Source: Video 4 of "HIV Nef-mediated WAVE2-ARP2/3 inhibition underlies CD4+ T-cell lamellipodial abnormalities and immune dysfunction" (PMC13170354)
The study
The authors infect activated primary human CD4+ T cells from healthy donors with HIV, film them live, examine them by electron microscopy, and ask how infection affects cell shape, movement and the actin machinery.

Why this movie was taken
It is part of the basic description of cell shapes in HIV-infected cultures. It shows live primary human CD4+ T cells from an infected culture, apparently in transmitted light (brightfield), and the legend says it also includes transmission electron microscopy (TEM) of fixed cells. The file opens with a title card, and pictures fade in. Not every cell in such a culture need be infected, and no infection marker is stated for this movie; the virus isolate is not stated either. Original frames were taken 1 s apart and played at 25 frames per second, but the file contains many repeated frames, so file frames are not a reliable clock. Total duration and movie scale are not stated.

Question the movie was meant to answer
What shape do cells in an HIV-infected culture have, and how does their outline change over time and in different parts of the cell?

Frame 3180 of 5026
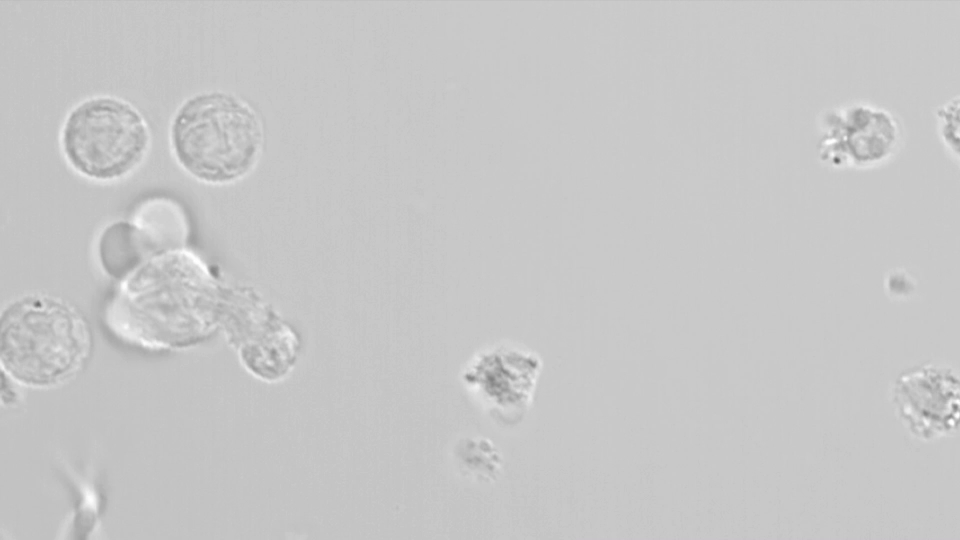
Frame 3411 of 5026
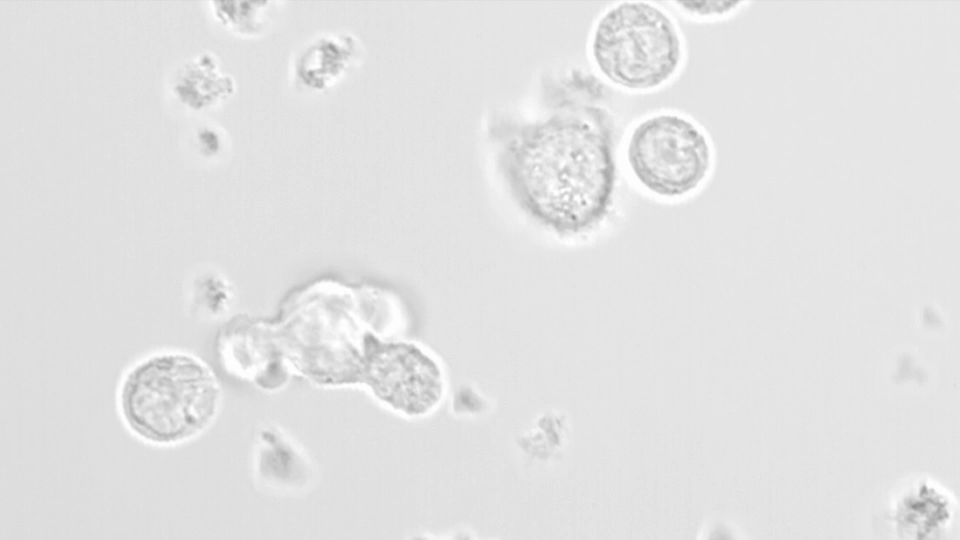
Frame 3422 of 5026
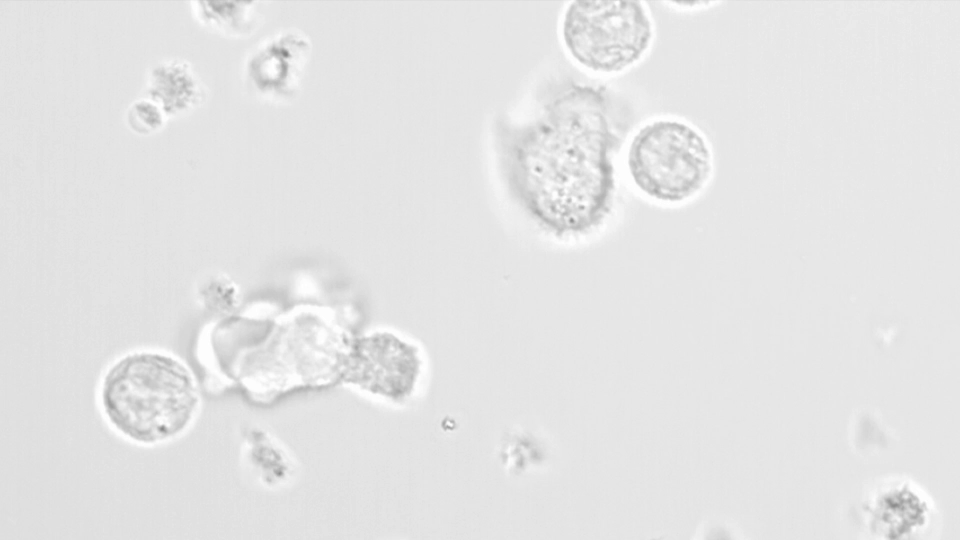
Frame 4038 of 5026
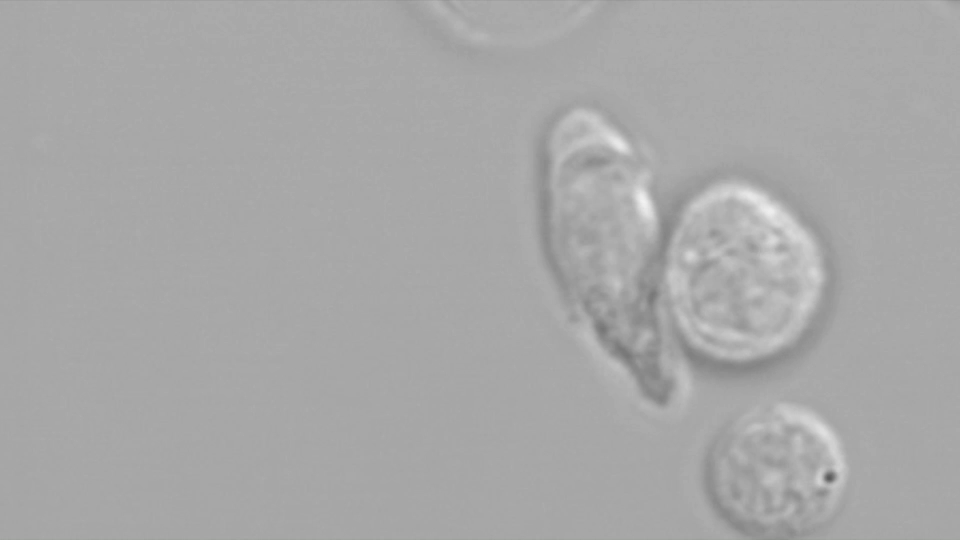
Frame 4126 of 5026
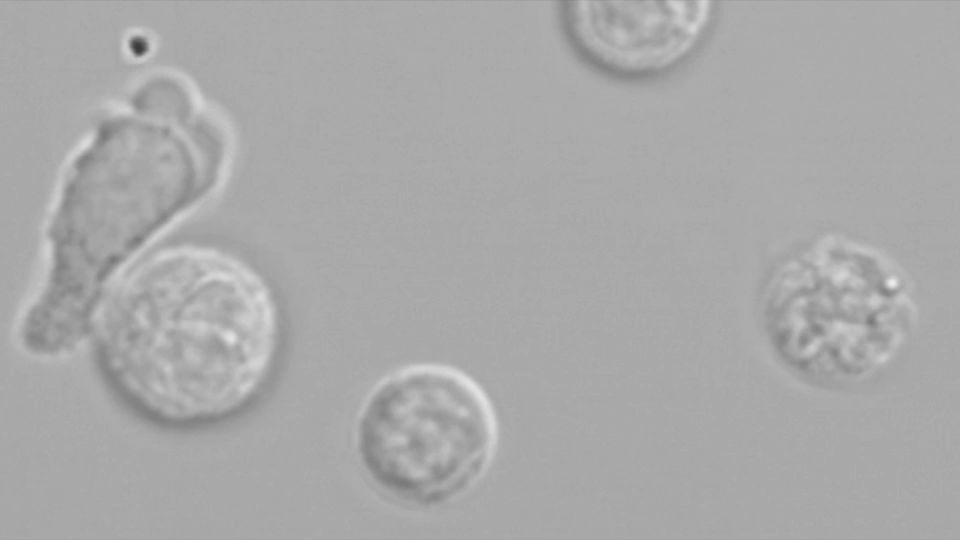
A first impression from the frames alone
Virus crowds one organelle-rich corner, opposite organelle-poor cytoplasm. Seen: many virus-like particles lie at one corner behind which sit mitochondria and Golgi; far fewer lie along the flanks, although at least one isolated particle occurs elsewhere. Established: Gag can concentrate at uropods. Inference: infected cells may keep virus release at the rear, spatially separated from the remodelled front. One section of one cell with no visible bleb cannot establish this.

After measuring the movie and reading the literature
HIV particles crowd one end of a cell
In one thin slice of one HIV-exposed T cell, 20 of 21 recognisable virus particles sit around one organelle-filled corner and none at the visible part of the opposite end; the paper already says that cells of this kind make virus at their rear, and fluorescent virus protein showed the same preference in 2010.

Not testable here: whether the crowded corner is truly the cell's rear, whether the virus was made there, and whether any of it relates to blebbing. That needs a rear-end marker, serial sections and live virus protein.

HIV leaves a T cell by budding through its outer membrane. A crawling T cell has an organelle-poor front and a rear stalk, the uropod, holding mitochondria, Golgi and centrosome. The first reader saw virus crowded at one organelle-rich corner and suggested that release is kept at the rear, away from the remodelled front.

The crowding is real in this one section of one cell. The frames are pans over still micrographs, stitched into panoramas. Particles have sharp envelopes and dense, sometimes cone-shaped cores. Of 21 marked by hand, 20 face about 14% of the visible outline; other small profiles are scattered (5 there, 15 elsewhere), so the bare flanks are not blindness. Uniform placement never reproduced this. If virus settles in clumps the answer depends on how many: two clumps give p = 0.15-0.24, three about 0.04, four or more 0.01 or less.

Behind the corner lie Golgi and mitochondria; the far end is organelle-poor and cut off by the picture edge. The likeliest reading is a uropod releasing and holding virus. Against it, no clear half-formed bud is visible, most particles are mature and free, and debris lies alongside.

Other cells give little support. The first fixed cell has one free particle and some bumps at its organelle-rich end; its bleb has no clear virion, only an unidentifiable dot nearby. The Rhino cell shows none in sampled views. Rounded blebbing cells and syncytia carry virus beside nuclei and blebs, so clustering alone does not show polarity. Uninfected uropods lack such particles.

The source paper already makes the claim: polarised blebbing cells produce virions at the distal uropod, citing Fig 1D and this movie; Fig 1D shows the first cell. Figs 2 and 3 add nothing on virus position. Earlier, in polarised primary CD4 T cells, Gag copolarised with CD43 in 100% and PSGL-1 in 96%.

What is left as new is a count from a single section. Whether bleb membrane is spared would be worth asking, since reduced actin branching is reported to increase release, but these images cannot say. Low interest.

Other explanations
1. Virus from elsewhere trapped at the corner. For: fibrous debris and an emptied vesicle beside it, mature free particles, no clear bud. Against: debris at the right of the field holds few clear cored virions; 17 of the 20 corner particles are within 500 nm of the membrane. About 0.15.

2. Chance: section plane, or a local clump unrelated to polarity. For: virus clusters on syncytia and rounded cells; p = 0.15-0.24 with two clumps. Against: particles spread along 4 um on two faces of the corner, and p falls to 0.01 or less with four or more clumps. About 0.15.

3. Artefact, or vesicles mistaken for virus. Against: cores are plain in the close-up, and coreless profiles are scattered. Under 0.01.

4. Separation from the front is a special consequence of blebbing or actin remodelling: a claim about cause, not an alternative to the above, and untestable here. Gag goes to uropods of polarised infected T cells in a study that does not invoke blebbing, so it is not needed.

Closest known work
Nearest: PMC2965768 (opened by search terms). Gag localises to the uropod in polarised primary CD4+ T cells, with mature matrix and Env there; the leading edge lacks membrane Gag. Same cell type and same polarity; differs in using fluorescence and markers, not thin-section EM of a culture with blebbing fronts.
PMC8541244 (opened): review restating Gag at uropods.
PMC10618566 (opened in part; abstract): Arp2/3 inhibition raises HIV release and Gag prefers F-actin-poor areas; 'uropod', 'bleb' and 'polariz' gave no passages. Bears on mechanism only.
PMC3734038 (opened in part): Gag polarisation at synapses was similar with and without Nef.
Left as new: only a particle count from one section of one cell.

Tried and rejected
Automatic thresholding failed: background varies and particles merge with cell and debris; outline and particles were marked by hand. Uniform placement as the only null was rejected because particles clump; varying the clumps weakened the result. Fluorescent Gag in S2 lies around one rounded cell and on one side of another, without a uropod marker, so it decides nothing. The first fixed cell was rechecked for virus on the bleb: no cored particle, one grey dot nearby, too few particles for a test. A search for related infected-cell migration work found no closer open paper.

